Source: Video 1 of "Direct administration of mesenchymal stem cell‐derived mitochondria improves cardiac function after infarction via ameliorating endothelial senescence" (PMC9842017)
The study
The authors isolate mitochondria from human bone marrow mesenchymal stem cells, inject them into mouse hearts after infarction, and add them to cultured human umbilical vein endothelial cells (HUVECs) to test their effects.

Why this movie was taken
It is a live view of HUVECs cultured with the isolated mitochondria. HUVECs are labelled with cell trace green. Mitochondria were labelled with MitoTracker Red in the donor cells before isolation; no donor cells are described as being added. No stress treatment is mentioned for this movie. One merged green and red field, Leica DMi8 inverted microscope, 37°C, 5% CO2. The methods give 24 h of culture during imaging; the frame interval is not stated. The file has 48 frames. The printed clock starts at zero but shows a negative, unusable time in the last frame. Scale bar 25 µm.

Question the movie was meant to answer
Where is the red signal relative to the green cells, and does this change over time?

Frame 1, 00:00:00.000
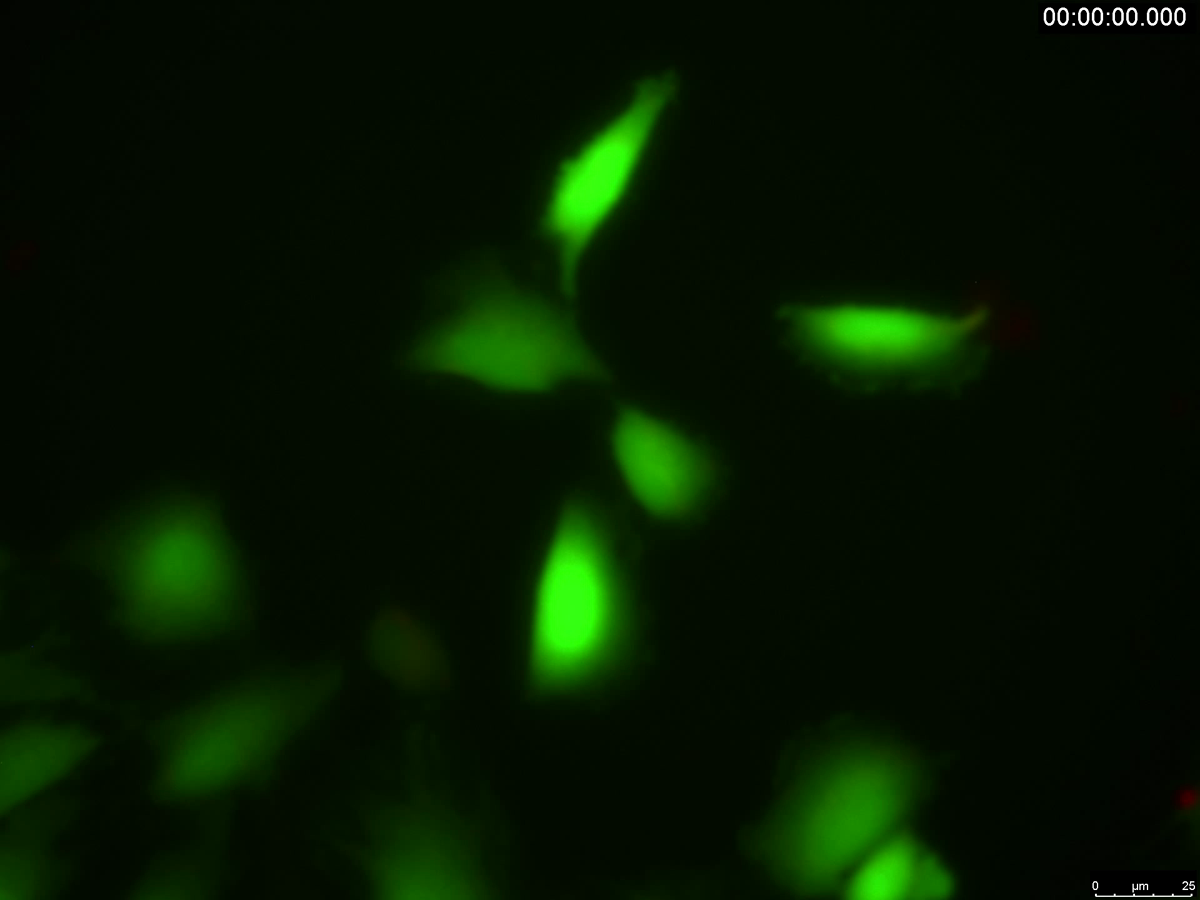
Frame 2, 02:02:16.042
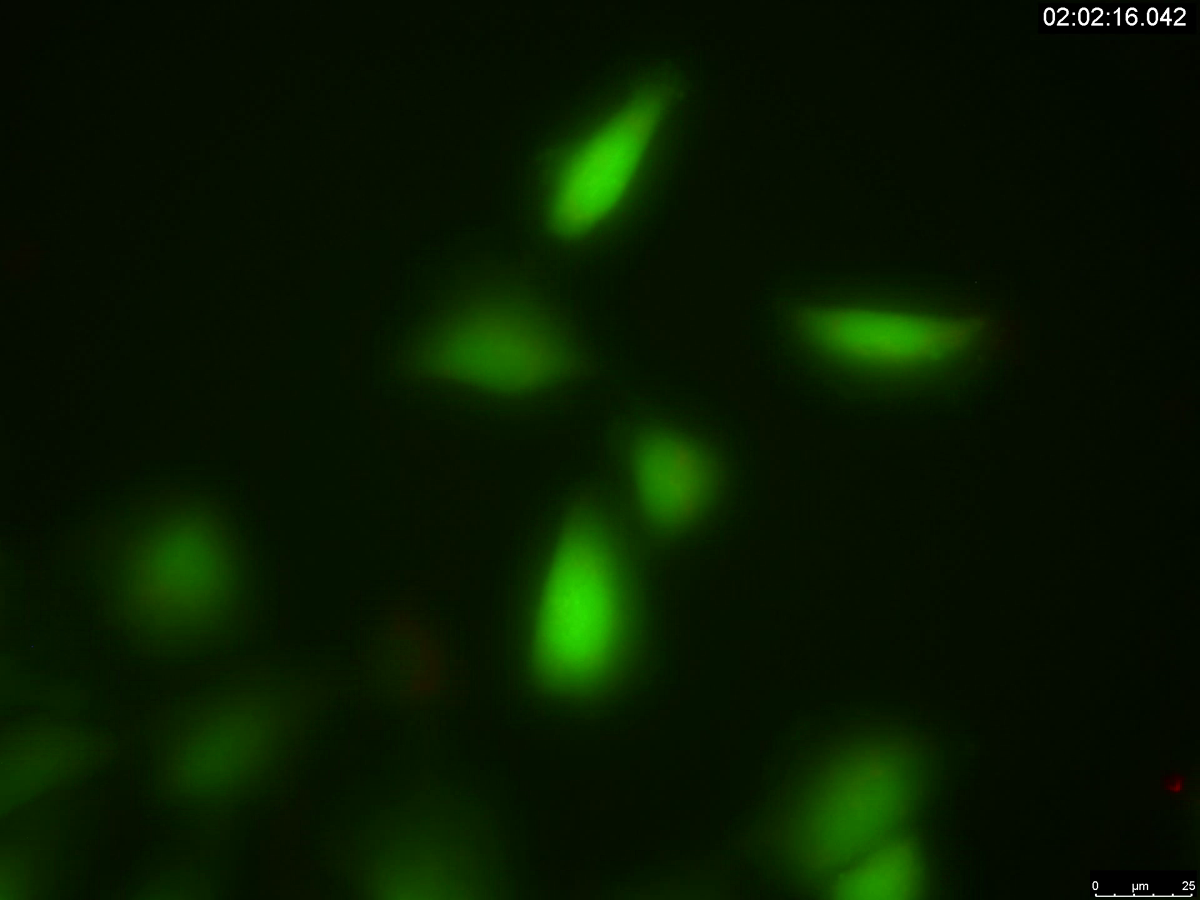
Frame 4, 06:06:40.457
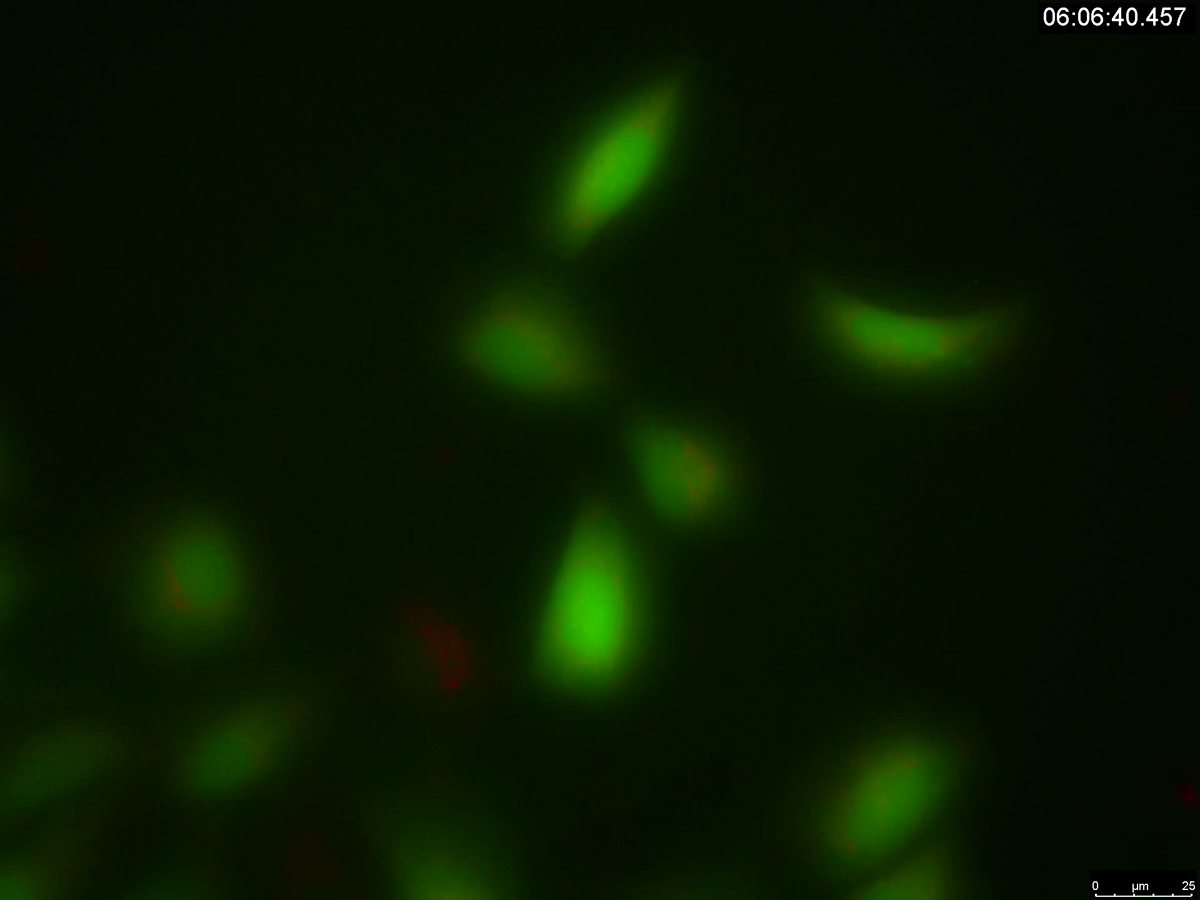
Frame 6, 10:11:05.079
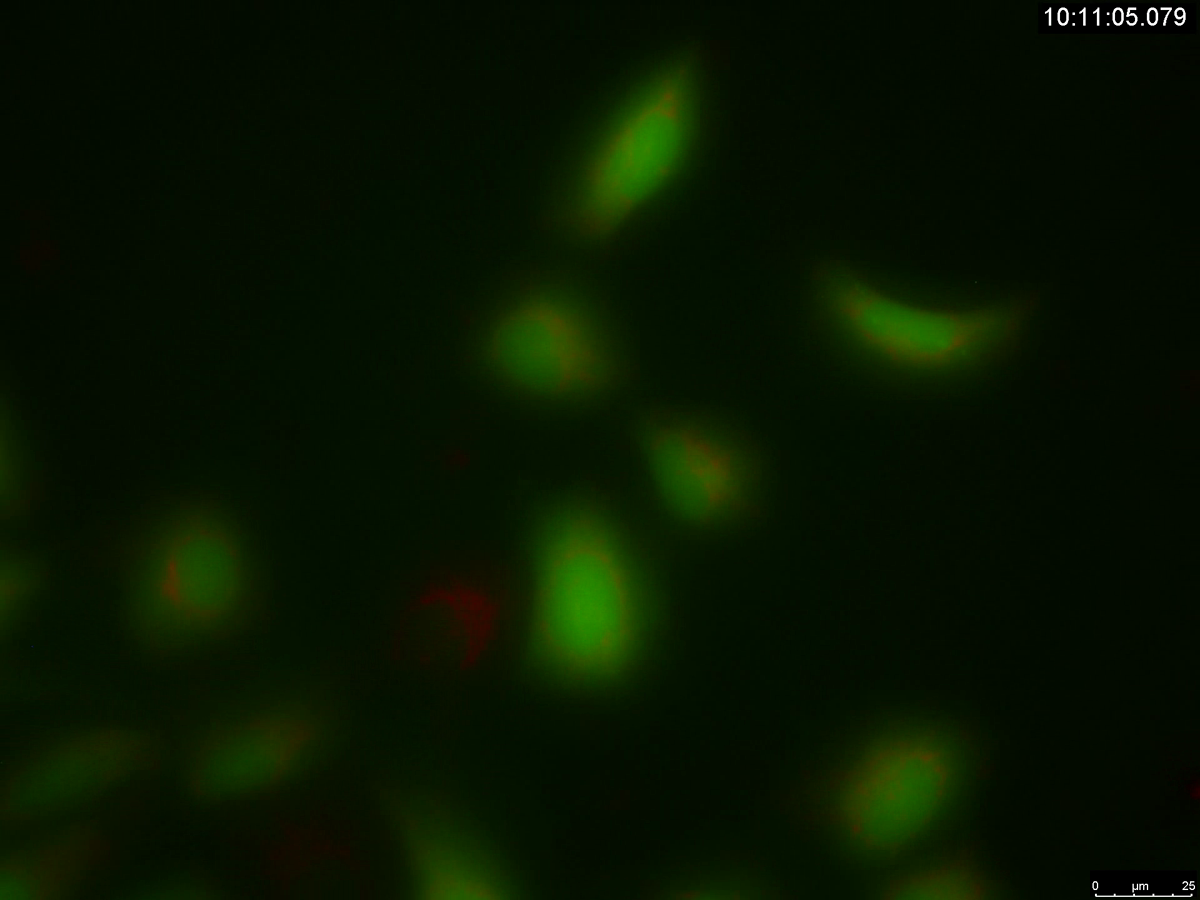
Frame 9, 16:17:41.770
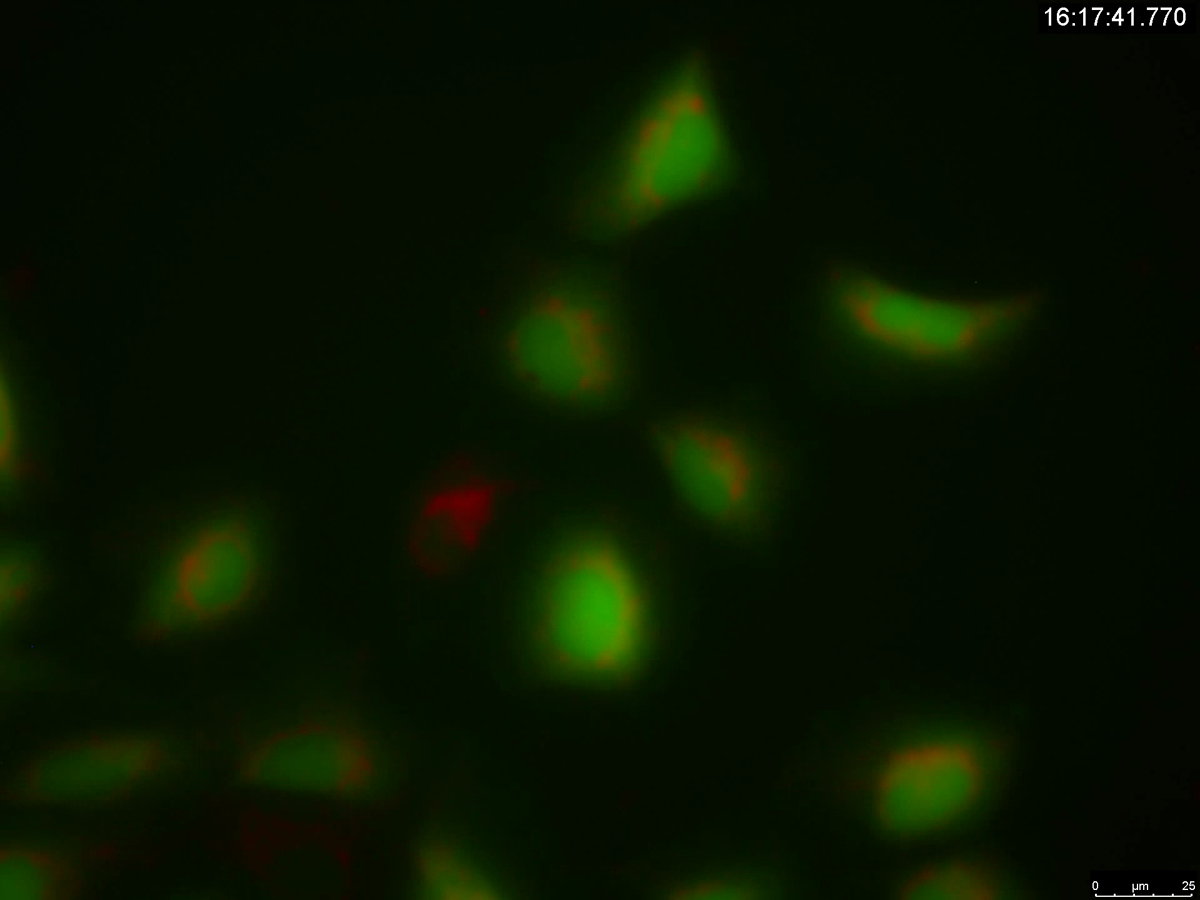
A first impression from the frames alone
The cell with least CellTrace is by far the most migratory. Seen: this cell crosses well over 100 µm, while the upper and elongated HUVECs stay within a few tens of micrometres and the central cells mostly reshape in place. It also looks flatter, with a clearly outlined dark nucleus. Inference: it could be a different cell type, such as a carried-over donor cell; a HUVEC that escaped CellTrace and any cost of labelling proteins; or one chance fast cell. Its faint start and MitoTracker gain in step with the HUVECs favour a HUVEC. The second CellTrace-poor cell travels much less, which weakens a general link with dye load.

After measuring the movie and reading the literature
Dimmest-labelled cell roams while brightly labelled neighbours stay put
In one sparse field of dye-labelled vessel-lining cells, the two cells with almost no green dye travelled farthest of ten, but none of six such cells roamed in the crowded sister film, where five of the six instead kept their spread shape; why is untested.

The decisive controls are missing: there is no unlabelled culture, no low-light culture and no CD31 staining. The one test I could run, in the sister movie, went against a general motility effect.

The observation itself holds. One of ten trackable cells, nearly free of green dye, moves 149 µm net by frame 40; eight labelled cells move 11-42 µm. Removing common drift leaves 143 µm against 4-29 µm. A second tracker agrees and contours show no swap. 

The other green-poor cell, which the first reader thought weakened the link, is second most mobile at 55 µm drift-corrected. Two of two green-poor cells therefore lead, a 1-in-45 event by chance, but noticed after looking. Among the eight labelled cells the trend is not significant (p = 0.14). The roamer is not shown to be flatter; its measured footprint is the smallest.

In the crowded sister movie none of six green-poor cells roams: 4-19 µm against a labelled median of 5.8 (p = 0.095), and motility does not fall with green. Crowding may hide an effect, but that is inference. What differs there is shape. Five of six green-poor cells stay spread to the end, against five of 25 labelled cells, and unrounded cells had about half the early green of rounded ones, even without the six. I scored this by eye, and thin cells look dimmer, so it is an association only.

My preferred reading, at about 40%, is that bright cells carry a dye-and-light burden that the dim ones escape. It is close to ordinary variation at 33%: PC3 speeds vary more than thirtyfold within one condition, and blue light is already known to slow those cells. A dye-expelling, motile HUVEC state remains possible. 

A donor cell is less likely, because the red signal rises ninefold as neighbours redden rather than starting bright, although the cell has a small red head start at frame 1 that favours the donor idea. The paper reports no dye-poor cells or tracks; it reports unchanged bulk transwell migration with added mitochondria. Speed is 2.4 µm/h by the printed clock or 9.5 µm/h over the stated 24 h, neither remarkable.

So a real, striking track is seen; its cause is untested. Its value is mainly a caution that dye load may confound HUVEC behaviour in these movies.

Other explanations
1. Chance fast HUVEC, dye irrelevant: about 33%. For: only 2 green-poor cells, one of them extreme; 0 of 6 in the sister movie; PC3 speeds in one condition span 0.67-24.12 nm/s. The roamer moves about 9.5 µm/h if 47 intervals fill the stated 24 h, or 2.4 µm/h by the printed clock, unremarkable for an adherent cell (general knowledge). Against: both dim cells rank top, p = 0.022, post hoc.
2. A HUVEC state that both retains little dye and migrates: about 15%. For: I recall, unverified, that C34852 is a calcein-AM product, which cells can export and which would not label proteins; calcein-low subpopulations exist in colon cancer (PMC3712565, abstract only). Against: no marker; 0 of 6 roam in the sister movie.
3. Carried-over donor MSC or another cell type: about 10%. For: low green, long track, and 6.6-7.9 counts of red at frame 1 beyond green bleed-through, when the eight labelled cells lie within about 3 counts of zero. Against: a prelabelled donor should start bright, but this cell rises about ninefold (6.6 to 60) by frame 9 while neighbours also redden. Identity unstained.
4. Drift, mistracking or splice: under 2%.
5. Mitochondrial cargo speeds the cell: unlikely; all cells redden and the paper finds no transwell effect. The roamer is however among the reddest at frames 7-11, so this is not excluded.

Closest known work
Nearest opened: PMC8718804 (keyword passages). Blue excitation alters PC3-GFP motility, faster at intermediate and slower at high intensity, with wide cell-to-cell variation. Same: light can slow labelled migrating cells. Differs: a cancer line, GFP, varied light rather than dye load. Left as new: only the single-field ranking of 2 green-poor cells and the low-dye/unrounded association in one HUVEC movie.
PMC11567556 (opened, passages): dye excitation damages intestinal organoids; no HUVEC tracking.
PMC10917768 (opened, passages): MitoTracker moves without mitochondria; bears on the red signal only.
PMC8745078 (opened, passages): HUVEC wound tracking; no dye comparison.
PMC3712565 (not opened; abstract): calcein-effluxing colon cancer cells; lead for rival 2.

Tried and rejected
Drift (removing it leaves 143 µm), identity swap (second tracker), single jump or splice. A general dye-motility rule failed within labelled cells and in the sister movie. Positive control: the sister-movie tracker follows the main-movie roamer but underestimates it (78 vs 89 µm, frames 6-24). Limits: some sister tracks matched poorly (lowest match 0.29 for green-poor cell P2), two labelled tracks (t, A) were excluded, and only hand-seeded cells were tracked. Ten literature searches found no dye-poor roaming HUVECs.

